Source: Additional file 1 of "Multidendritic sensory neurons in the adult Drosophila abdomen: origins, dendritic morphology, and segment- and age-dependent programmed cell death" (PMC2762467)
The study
The authors follow dendritic arborization (da) sensory neurons of the abdominal body wall from larva through metamorphosis to adult, asking what becomes of each neuron and its dendrites.

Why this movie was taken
It is part of the introductory description of da neurons in early metamorphosis, imaging a class IV da neuron, ddaC, together with hemocytes (blood cells) in a living pupa by confocal microscopy. Genotype UAS-EGFP; ppk-EGFP/pxn-Gal4: ppk-EGFP labels class IV neurons and pxn-Gal4 drives EGFP in hemocytes. Both labels are EGFP, shown in one greyscale channel, so colour does not separate the cell types. Single panel; in this study anterior is left and dorsal is up. Z-step 1.5 µm, one frame every 5 min; the printed clock runs from 0 hr 0 min to 1 hr 55 min. The caption gives 4 h 50 min to 6 h after puparium formation, which is shorter than the clock, so the exact starting age is unsure. No scale bar in the frames.

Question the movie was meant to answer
What do the ddaC dendrites and the hemocytes do over this period, in shape and position?

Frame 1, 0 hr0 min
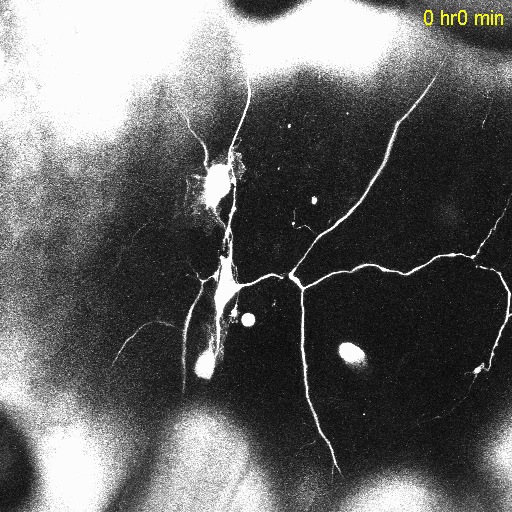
The system is a class IV sensory neuron, ddaC, sharing the pupal body wall with hemocytes, the fly's macrophage-like blood cells. In the larva, ddaC spreads a dense nociceptive arbor beneath the epidermis. From other work, ecdysone at pupariation drives ddaC to prune this arbor while its soma and axon survive: local cytoskeletal breakdown thins proximal dendrites, which are severed from about 4-6 h after puparium formation (PMC4634852). Epidermal cells, rather than hemocytes, are reported as the main phagocytes of the debris (PMC11267989). The movie follows how dendrites and hemocytes change together.

ddaC already appears to be pruning. Its angular soma still bears thick primary dendrites, but few fine side branches remain compared with a typical larval arbor. The main posterior dendrite narrows just before its major fork to a thin thread that still bridges the two sides, so this is a likely severing site but not yet a break. A narrow gap lies farther out.

With both cell types carrying EGFP, I identify hemocytes by shape. A large one dorsal to the soma spreads ruffled lamellae against a dendrite, and another probably sits ventrally, with processes along the neuron. Compact rounded cells nearby are probably less adherent hemocytes. Contact is clear, but engulfment is not yet shown. The diffuse surrounding glow is probably deeper tissue such as fat body.

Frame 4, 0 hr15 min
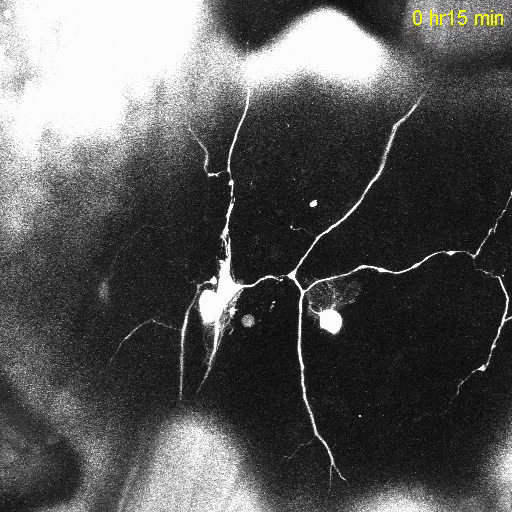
The hemocytes are actively patrolling ddaC while its main branches largely hold, so phagocyte movement is much faster here than dendrite loss. The dorsal hemocyte crawls down to the soma and the ventral one climbs up to it, then stretches across the anterior dendrite. By 15 min only one large body is distinct beside the soma. With five-minute sampling and a shared label, I cannot tell which cell it is.

The posterior hemocyte alternates between rounded and spread, and now fans a lamella into the dendritic fork. That corrects my "less adherent" label for this cell: its compact shape was transient. Probably actin-driven protrusion and retraction let these cells probe surfaces. The smaller disc posterior to the soma neither moves nor spreads, and it dims sharply at 15 min, so it may be a rounded cell or remnant rather than a crawling hemocyte.

Where the dorsal hemocyte left, the dorsal dendrite remains continuous and still carries its side branch, so contact alone did not cut it. The thread before the fork still joins soma side to fork, so the posterior dendrite is thinned but not severed. Farther out, beads and thread now show in the narrow gap of the far posterior branch, so that gap was probably also a very thin link. Engulfment is still not evident.

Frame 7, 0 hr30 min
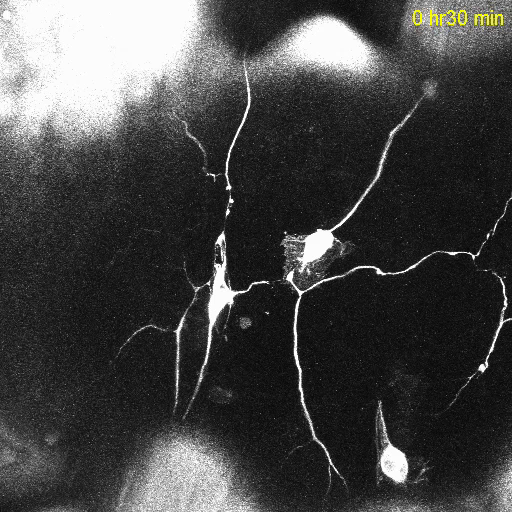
A hemocyte now appears to take up a small piece of debris beside ddaC. The cell at the fork probably crossed the posterior branch by 20 min, leaving that branch continuous, and spread over the dorsal-posterior dendrite. A bright loose fragment, unchanged for the first 15 min, sits at the rim of its lamella at 20 min and is gone from that place by 25 min, so uptake is likely. The short side twig beside it is only covered: its end bead still shows at the lamella's edge at 30 min. A stretch of the dorsal-posterior dendrite is no longer distinct at 30 min beneath the cell; the hemocyte may have damaged it, or may simply hide it.

The link before the fork is failing. From 20 min the thread dims and breaks into specks, and the thick soma-side part ends farther back. No hemocyte body lies on it as it thins, so local breakdown inside the neuron is probable, although a lamella reaches the fork end by 30 min. The dorsal dendrite is thinner and more beaded above the soma, probably from local cytoskeletal loss.

A hemocyte, probably the one beside the soma, moves down the ventral process, which is probably ddaC's axon, rounds up free of it, then fades, perhaps into deeper hemolymph. Another arrives from the ventral side.

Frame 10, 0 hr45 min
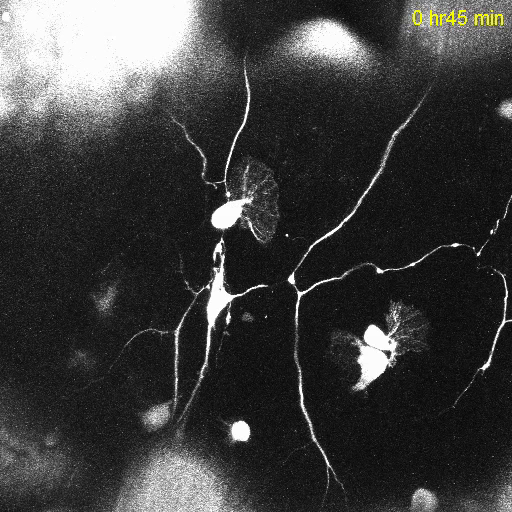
The hemocytes keep surveying ddaC, and most major shafts they touch survive. The fork hemocyte slides off the dorsal-posterior dendrite by 40 min, wraps a hooked process across the fork, and is gone at 45 min. Both posterior branches still join the fork, so the shaft I thought might be damaged was only hidden. The side twig also survives, as a thinner thread with its end bead. The site of the loose fragment, however, is bare now that the lamella has left, which strengthens the reading that this hemocyte took it up, although carrying it away would look the same.

A hemocyte appears against the ventral side of the soma, probably climbs past it by 40 min, and at 45 min sits on the beaded dorsal dendrite with a broad, probably actin-driven lamella. Whether it is removing the beads is unclear, because its body covers them; the side branch above remains attached.

The thread before the fork is down to background or nearly so by 40-45 min, so the posterior dendrite is now probably severed there. The thinning began before a hemocyte lay on the link, which favours weakening inside the neuron, but a lamella covered its fork end at 30-35 min as the last of it failed, so a mechanical contribution is possible. Two hemocytes now touch between the posterior branches; one is probably the fork cell. The ventral-posterior branch has begun to dim just beyond the fork.

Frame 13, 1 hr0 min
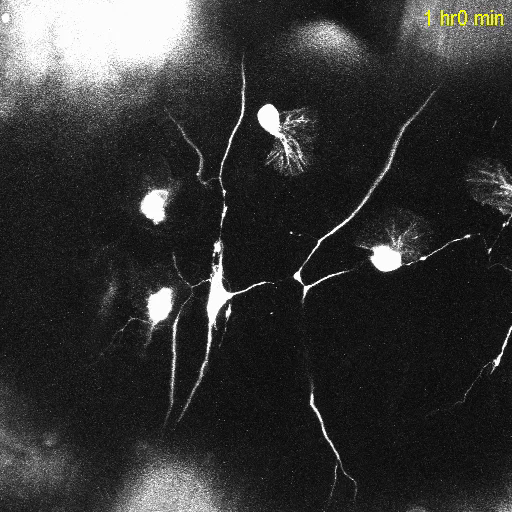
DdaC now appears to be losing continuity within shafts beyond the fork, while hemocytes keep moving along what remains. The ventral-posterior dendrite, already dim at 45 min, falls to a ghost thread between the fork and a distal piece that stays as bright as before. The posterior branch also dims some way beyond the fork. No hemocyte body sits on either stretch as it fades, so local cytoskeletal breakdown inside the neuron is possible. Body-wall tissue tilting out of the imaged depth could equally dim both: the deeper-tissue glow is falling steadily, so the sampled depth is probably changing.

The two touching hemocytes separate. One spreads over the far posterior node at 50-55 min; when uncovered at 1 hr, the node is joined to the shaft only by a thin bent thread, so contact may have weakened it. The other extends a lamella toward the dim posterior branch and by 1 hr settles on it, consistent with recruitment to weakened dendrite but possibly chance.

The dorsal hemocyte leaves the beaded dendrite by 50 min and crawls dorsally, exposing beads and a thin link still in place, so it did not clear them. Anteriorly, a hemocyte briefly reaches a thin twig, which persists, and another settles by the anterior side branch. Contact still does not mean engulfment.

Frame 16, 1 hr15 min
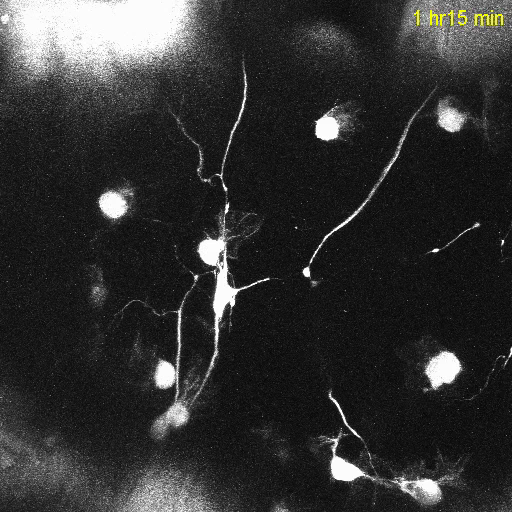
DdaC's posterior arbor is now shifting away from the soma as more of it drops from view. Since 45 min the soma-side stump has kept its length while the fork has moved posteriorly, so the severing gap is about 60% wider. The break came before most of this shift. In other work, pupal tissue movements tear weakened class IV dendrites (PMC9856751); here movement at least draws the cut ends apart.

The hemocyte on the posterior branch leaves by 1 hr 5 min, exposing a gap. The stub on the fork side then dims and shortens over ten minutes to a faint remnant, leaving an isolated beaded fragment farther out, whose thread to the far posterior node also disappears. Local breakdown inside the neuron would fit, and that hemocyte may have removed the stretch it covered. The ghost thread of the ventral-posterior branch has also almost gone. The dorsal-posterior branch stays bright, but it lies on the other side of the fork, so a local tilt out of the imaged depth remains possible.

Hemocytes reach the ventral-posterior branch's terminal twigs by 1 hr 10 min, and at 1 hr 15 min two hold them with joined processes. The piece was already moving posteriorly before they arrived, as was the posterior fragment, so tissue movement explains the shift without tugging; uptake is unproven.

The anterior hemocyte stretches toward the soma, then probably climbs onto the beaded dorsal dendrite. The side branch it left remains attached.

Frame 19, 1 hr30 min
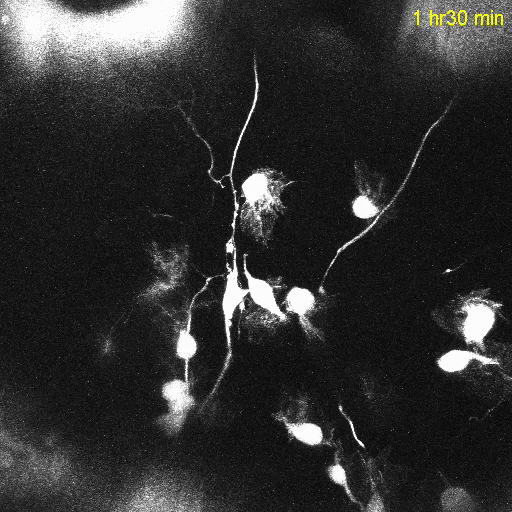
DdaC's severed pieces continue to deteriorate as hemocytes crowd in. The far posterior fragment, stable until 1 hr 20 min, shrinks over ten minutes to one bead and a thin thread. The bulb at the old fork dims at 25 min but is bright again at 30 min, so that dip was probably a change of depth rather than loss. The dorsal-posterior dendrite thins over the same ten minutes. A hemocyte sat on its middle at 20 min, one lay beside its lower part at 25 min and one touches it again at 30 min, so breakdown inside the cut dendrite and hemocyte attack are both possible; uptake by unlabelled epidermis is too. The ventral-posterior piece shows a gap once its two hemocytes leave, so they may have cut or removed part of it.

About ten hemocyte bodies are now distinct in the field, against two or three at 30 min. They gather around the soma, then occupy the severing gap at 1 hr 30 min: a spindle-shaped one covers the posterior stump and a rounder one approaches the fork end. These bodies arrive well after the break; whether they now eat the stump is hidden.

The anterior side branch shortens from its tip at 20-25 min and is no longer distinct at 30 min beneath spreading lamella. This weakens my claim that contact spares connected dendrite, although the dorsal side branch again survives a visit.

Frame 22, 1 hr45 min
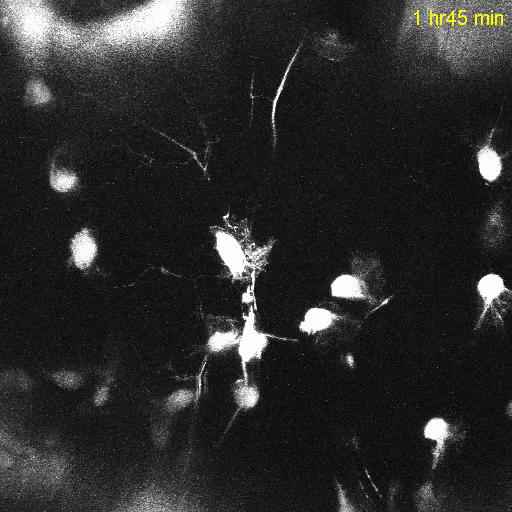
DdaC is now separating from most of its remaining arbor. The dorsal-posterior dendrite dims along its middle at 35 min, loses that stretch at 40 min and is a short piece at 45 min. Hemocytes had sat on this middle at 1 hr 20 min and touched it at 1 hr 30 min, so damage by them is as possible as breakdown within the cut dendrite, and the tissue is shifting too. A bead, blurred at 35 min and bright again at 45 min, now lies ventral to this dendrite's free end. It is probably what remains of the fork, which therefore dipped out of the imaged depth and has parted from the dorsal-posterior dendrite.

The dorsal shaft thins above its side branch by 40 min, before contact there. By 45 min a hemocyte spreads over that branch point, and bare gaps isolate both the distal shaft and the side branch. The side branch was still distinct at 40 min, so this hemocyte may have severed or eaten weakened dendrite; uptake is not visible.

The posterior stump is clear again at 45 min after its hemocytes move off, about as long as before, so they did not eat it.

The anterior dendrite ends in a free hook beside hemocyte lamella at 40 min, and a hemocyte fills that break at 45 min. The thin dorsal twig on it is still there at 40 min, while only a short stub is visible where its side branch left, so that branch was probably mostly lost.

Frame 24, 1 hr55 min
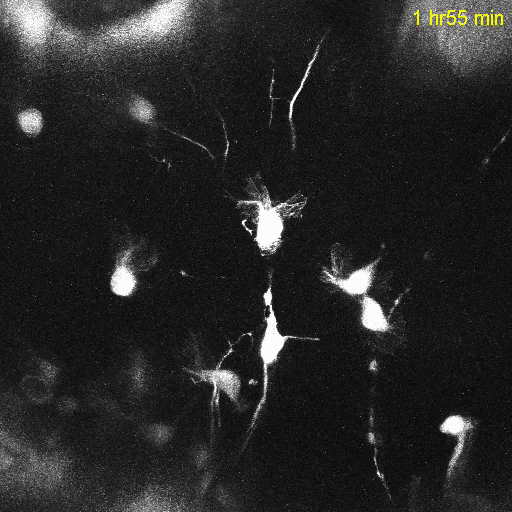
DdaC ends the movie largely stripped of connected dendrites while its soma survives. The dorsal hemocyte moves off the shaft by 50 min, exposing a bare gap above a short, beaded, tapering stump. A bright curl stays at the hemocyte's edge as it moves, probably a captured dendrite piece, though a membrane ruffle is possible. Uptake is still not shown. The posterior stump keeps its length, unattended.

The anterior hemocyte bridges the soma and anterior dendrite at 50 min, then slides ventrally along the dendrite. The dendrite's hooked end is again free beside the soma, confirming it is detached, not masked. By contrast, the ventral process stays continuous after its hemocyte leaves, as expected if it is the axon, which pruning is known to spare.

A beaded string reappears below the fork bead, along the line of the ventral-posterior branch. That branch was therefore fragmenting in place, and much of its earlier disappearance was loss from the imaged depth rather than removal. The dorsal-posterior remnant is beaded, with a hemocyte beside it. Overall, the first break thinned before hemocytes lay on it, favouring weakening inside the neuron, but for later breaks either a hemocyte had visited first or depth changes blur the timing, so hemocytes may finish some weakened pieces.

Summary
DdaC prunes its larval arbor while its soma and probable axon survive, and hemocytes crawl over the arbor throughout. At 0 min, thick dendrites remain, and the posterior one has thinned to a thread before its fork. The thread dims from 20 min and is lost by 40-45 min, while the dorsal dendrite thins and beads. The fork then shifts away from the soma, widening the gap by about 60% by 1 hr 15 min. From 45 min to 1 hr 15 min, the ventral-posterior and posterior branches fade beyond the fork, though part of the ventral-posterior one reappears as beads at the end. The dorsal-posterior dendrite thins from about 1 hr 25 min and is mostly gone by 1 hr 45 min, when the dorsal shaft and anterior dendrite are also detached, with hemocytes at both breaks. At 1 hr 55 min, short stumps, beaded fragments and the ventral process remain.

The hemocytes alternate between compact and fan-like forms, probably through actin-driven protrusion. About ten are distinct in the field at 1 hr 30 min, against two or three at 30 min. In other work, ecdysone drives local cytoskeletal breakdown, tissue movement tears weakened dendrites (PMC9856751), and epidermal cells are the main phagocytes (PMC11267989). This sequence is compatible, but hormone, cytoskeleton and epidermis are not visible here.

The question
The movie answers this partly. For shape and position it is clear: ddaC's dendrites thin, bead, break and shrink while the soma persists (compare 0 min, 1 hr and 1 hr 55 min), and hemocytes migrate, spread lamellae and touch both intact and severed dendrites (30 min, 1 hr, 1 hr 30 min). The first break thins before any hemocyte lies on it, supporting weakening inside the neuron, but a lamella overlaps the last of the link, and hemocytes visit the dorsal-posterior dendrite before it fails. Many contacts leave dendrite unharmed: the dorsal side branch survives several, and the posterior stump survives being covered at 1 hr 30 min. The best case for uptake is a small loose fragment at a lamella's rim at 20 min, gone by 25 min and never seen again. Engulfment of attached dendrite is not shown, because the shared EGFP hides dendrite beneath hemocyte bodies. Five-minute sampling leaves cell identities uncertain, and changing depth hid branches that later reappeared.

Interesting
1. The posterior link breaks by about 45 min, and most of the fork's movement away from the soma follows. The dendrite may be weakened from inside first, with tissue movement then parting the ends. Moderately sure of the order, since smaller movements between frames would be missed. Test: image every few seconds with a cytoskeletal marker, and block the pupal body contractions.

2. More hemocytes lie near ddaC at 1 hr 30 min than at 30 min, suggesting recruitment by damaged dendrite. Low confidence, since cells also enter from other depths and hemolymph flow could deliver them. Test: track two-colour hemocytes around pruning and pruning-blocked neurons, and remove the engulfment receptor Draper from hemocytes.

3. The base of the dorsal dendrite is thickened and perforated, clearly from 20 min and already hinted at 0 min, until the end, where the surviving stump tapers. This could be vacuoles, a split neurite or persistent hemocyte membrane. Fairly sure of the form, unsure of its cause. Test: separate membrane labels for neuron and hemocyte, then electron microscopy.

